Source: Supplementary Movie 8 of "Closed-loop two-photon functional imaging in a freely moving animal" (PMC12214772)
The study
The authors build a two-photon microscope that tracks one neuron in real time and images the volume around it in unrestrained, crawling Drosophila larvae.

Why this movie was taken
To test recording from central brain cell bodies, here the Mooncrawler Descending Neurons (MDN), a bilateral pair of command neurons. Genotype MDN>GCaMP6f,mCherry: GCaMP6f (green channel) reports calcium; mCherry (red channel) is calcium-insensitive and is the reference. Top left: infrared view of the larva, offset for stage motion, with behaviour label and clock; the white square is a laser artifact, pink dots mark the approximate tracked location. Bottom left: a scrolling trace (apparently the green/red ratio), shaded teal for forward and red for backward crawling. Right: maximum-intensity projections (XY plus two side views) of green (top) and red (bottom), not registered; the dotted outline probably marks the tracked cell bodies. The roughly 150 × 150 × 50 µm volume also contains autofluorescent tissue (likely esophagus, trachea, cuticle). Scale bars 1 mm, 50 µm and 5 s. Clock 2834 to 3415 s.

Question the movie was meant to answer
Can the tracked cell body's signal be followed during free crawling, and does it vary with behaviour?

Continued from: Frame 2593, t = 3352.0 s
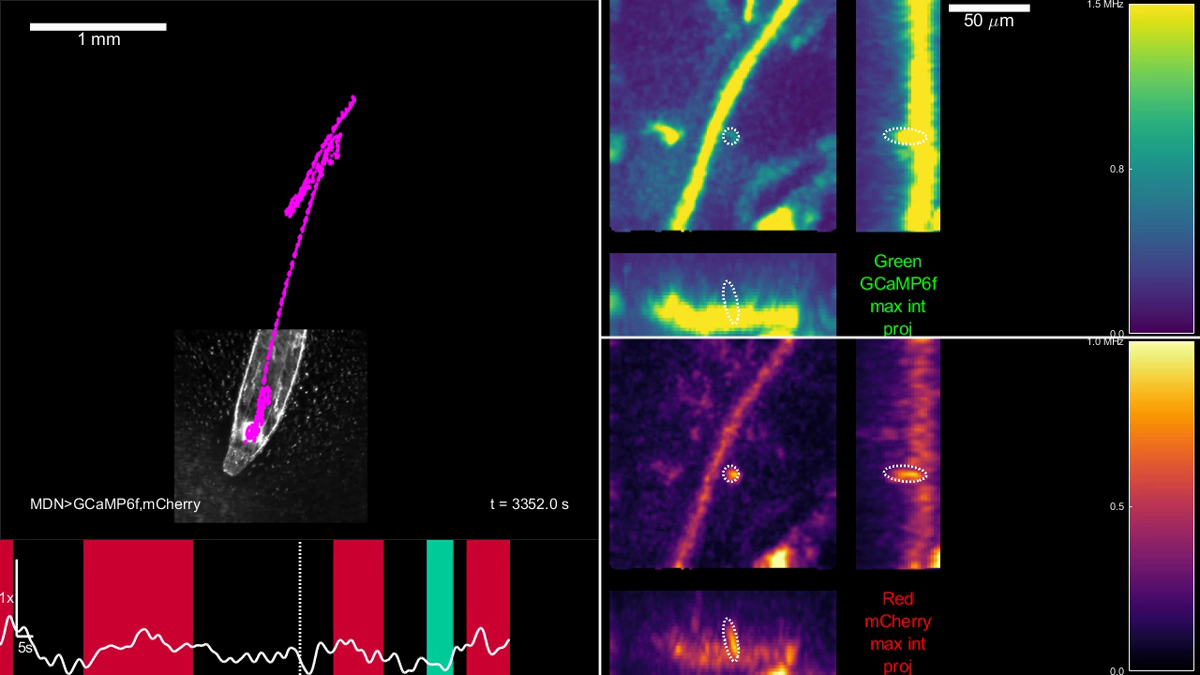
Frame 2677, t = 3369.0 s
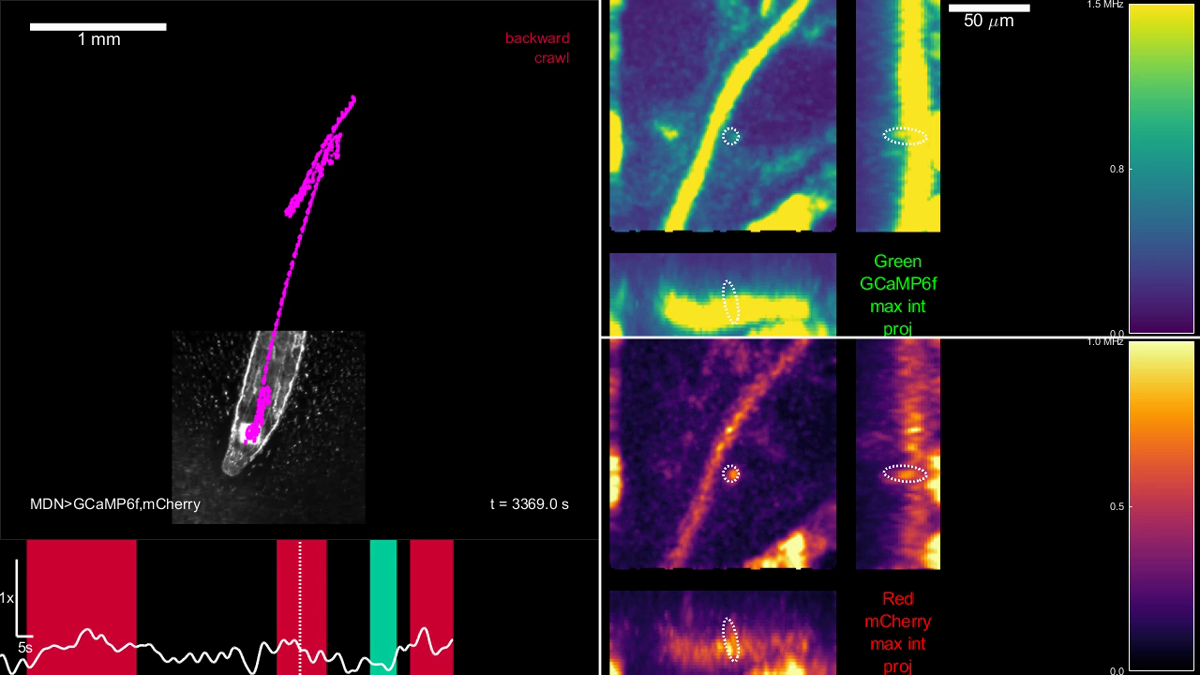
The MDN cell reactivates weakly as the larva enters a fifth backward-labelled bout, again without carrying it backward. Its ratio falls to the floor near 3355 s, then climbs to nearly 0.4x by about 3358 s, some 4 s before the label at 3362 s. It dips to about 0.25x, reaches a little over 0.4x between 3364 and 3367 s and has eased to about 0.3x by 3369 s. A short lead has therefore returned, and the pre-label climb from the floor is larger than the recent ripples; but swings of this size also occur in a GFP-expressing MDN larva, so it is weak evidence that MDN starts this bout.

The tracked cell and head stay nearly in place, as in the fourth reversal, so modest MDN drive coincides with a backward state but probably does not recruit waves strong enough for travel. Only by 3369 s does the strand bend slightly and bright tissue enter the volume's edges, perhaps as a contraction begins. The ratio rose before this shift, which therefore cannot have caused it. mCherry still marks the cell; GCaMP6f forms no distinct spot, consistent with weak activity.

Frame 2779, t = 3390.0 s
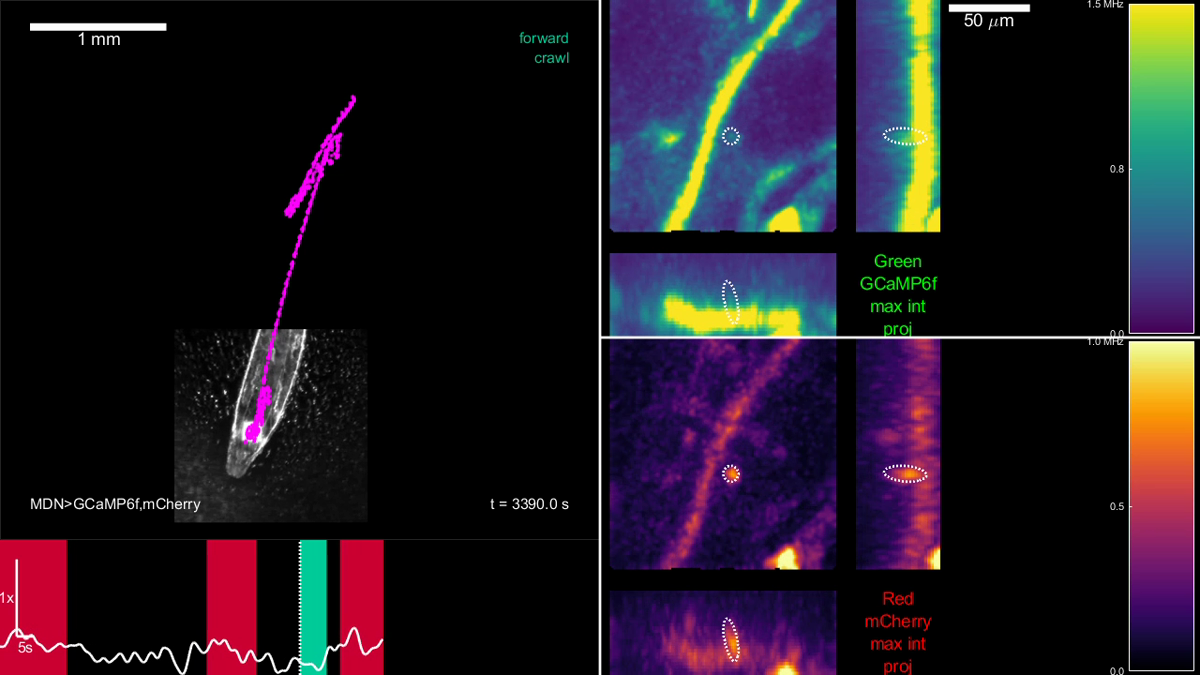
The MDN cell winds down as the fifth reversal ends, and its calcium is low when the forward label appears at 3390 s. From about 0.3x above its floor the ratio declines, with ripples, and reaches the floor at about 3383 to 3386 s; a small rebound of about 0.2x has faded to roughly 0.1x by 3390 s. This matches earlier bouts in which forward crawling began once MDN drive had faded, but here about 13 s pass between the backward and forward labels, again suggesting that forward circuits need their own excitation.

The bout's only clear movement comes at its end: near 3376 s the head and cell pull back roughly 0.1 mm and the strand folds, then both recover by about 3382 s with no net travel. This retraction comes several seconds after the calcium peak and brings only a small bump, to about 0.3x at 3375 s, so neither movement nor its sensory feedback appears to drive the cell strongly. The larva then lies nearly still, and forward displacement has yet to show. mCherry still marks the cell while GCaMP6f forms no distinct spot, supporting a real fall in calcium.

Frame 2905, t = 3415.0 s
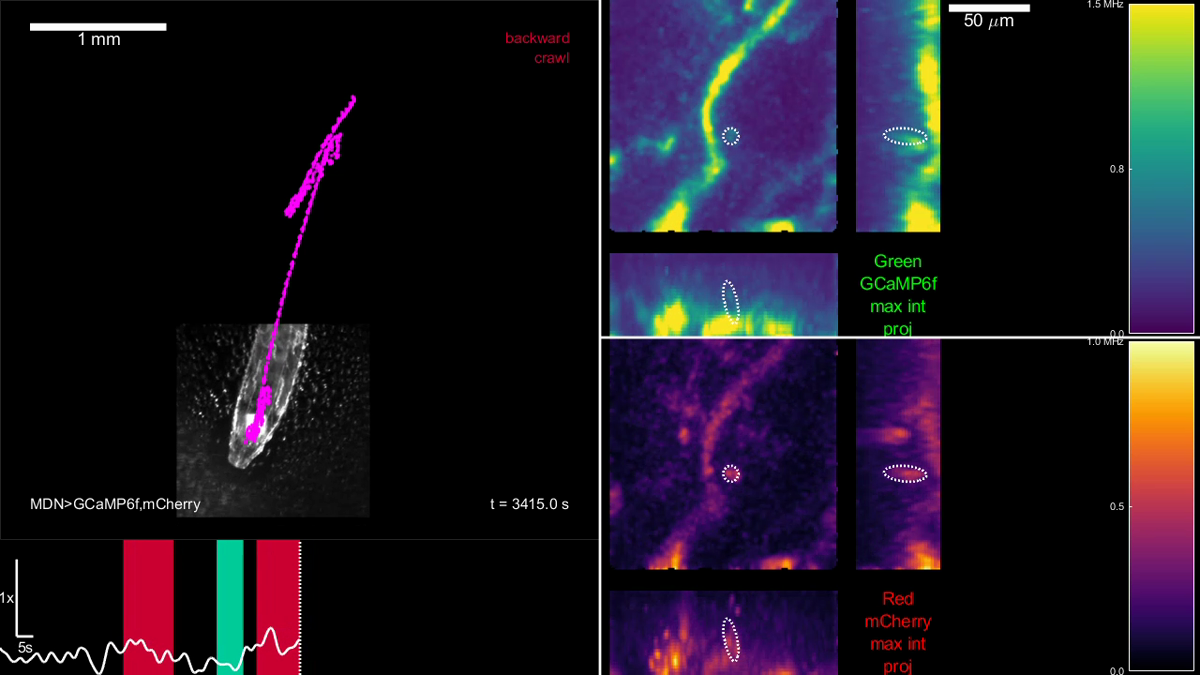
The MDN cell switches from silence to moderate activity as the larva abandons a feeble forward bout and enters a sixth backward-labelled one. During the forward label, the cell advances only about 0.03 mm while its ratio stays near the floor, so MDN silence again fails to ensure propulsion. The ratio begins rising near 3396 s, still within that label, and reaches roughly 0.3x by 3399 s, before the backward label at about 3402 s. This lead of several seconds is consistent with MDN helping start the reversal, but leads have varied too much to establish that.

A brief retraction of about 0.08 mm near 3401 s folds the strand and has recovered by 3403 s. The ratio peaks at nearly 0.6x at about 3406 s, some 5 s after the pull and with the body still, while mCherry marks the cell, so displacement explains this peak poorly. The ratio then dips to roughly 0.25x and rises again to about 0.4x, mostly before the head pulls back about 0.06 mm, the strand folds and mCherry dims in the final volume.

Across the movie, MDN calcium rises with the backward state. The strongest response came with the longest retreat, but similar moderate responses came with clear travel in the second reversal and almost none in the third, so MDN strength alone does not set travel.

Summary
MDN are descending command neurons; in other work, activating them triggers backward crawling while partner circuits suppress forward crawling [PMC6097840]. Here the tracked MDN cell stayed near its calcium floor during forward crawling (2834 to 2906 s). After a small, ambiguous bump, it climbed about 10 s before the first labelled reversal (about 2928 to 3009 s), peaking near 1.6x above the floor at 2978 s. It declined as that bout ended and was quiet by about 3058 s, during vigorous forward crawling. A second reversal (about 3140 to 3205 s) brought a weaker rise, to about 0.8x. Later reversals starting near 3247, 3287, 3362 and 3402 s peaked at roughly 0.75x, 0.6x, 0.4x and 0.6x, with little or no net retreat. The first three reversals were each preceded by a sideways head sweep (2908 and 2922, 3133, 3245 s), and the first two ended with one (3012, 3208 s), so the larva changed direction of travel through a probing pause. Between later bouts it often stalled, repeating small retractions at low MDN calcium. MDN drive therefore accompanies the backward state, while downstream circuits probably determine whether waves produce travel or forward crawling resumes.

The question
The movie clearly shows that the cell can be followed: its mCherry body stays within the outline through 1.3 mm of forward travel, reversals and tissue folding (3044, 3117, 3244 s), and its average brightness hardly changes between behaviours. It partly answers whether calcium varies with behaviour. The first reversal is convincing: GCaMP6f averages more than twice its forward level with unchanged mCherry, and the spot is gone by 3044 s. The second and third reversals repeat the rise at about 1.5 times the forward level. Later ones are less secure: in a GFP-expressing MDN larva from the same study, which cannot report calcium, the ratio does not differ on average between forward and backward crawling, but single swings reach about 0.5x. One cell in one larva cannot establish generality. Calcium led the first backward movement by a few seconds in some reversals and followed it in the third, so timing cannot establish causation.

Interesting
1. Reversal responses and backward travel both weakened over roughly ten minutes. MDN or its inputs may adapt, though fatigue or heating could contribute; bleaching is unlikely, because mCherry and forward-crawling GCaMP6f are as bright late as early. The trend is fairly clear, its cause unknown. Evoke reversals repeatedly while varying rest and laser dose.

2. Low MDN calcium did not guarantee forward crawling (3283, 3337, 3352 s), and moderate calcium did not guarantee retreat (3316 s). Forward circuits probably need their own excitation. I am fairly confident of the dissociation, but not the mechanism; somatic calcium may miss sparse spikes. Image MDN with forward and backward premotor neurons while grading MDN activation.

3. In the first reversal the cell retreated in steps about every 7 s, slowing to about 9 s, and the ratio oscillated in step, cresting 1 to 3 s after most pulls. Backward waves may feed back onto MDN, but the GFP larva shows a similar step-locked rise of about 0.15x, so motion probably explains much of it. My confidence in feedback is low. Look for oscillations in isolated nervous systems, where nothing moves.

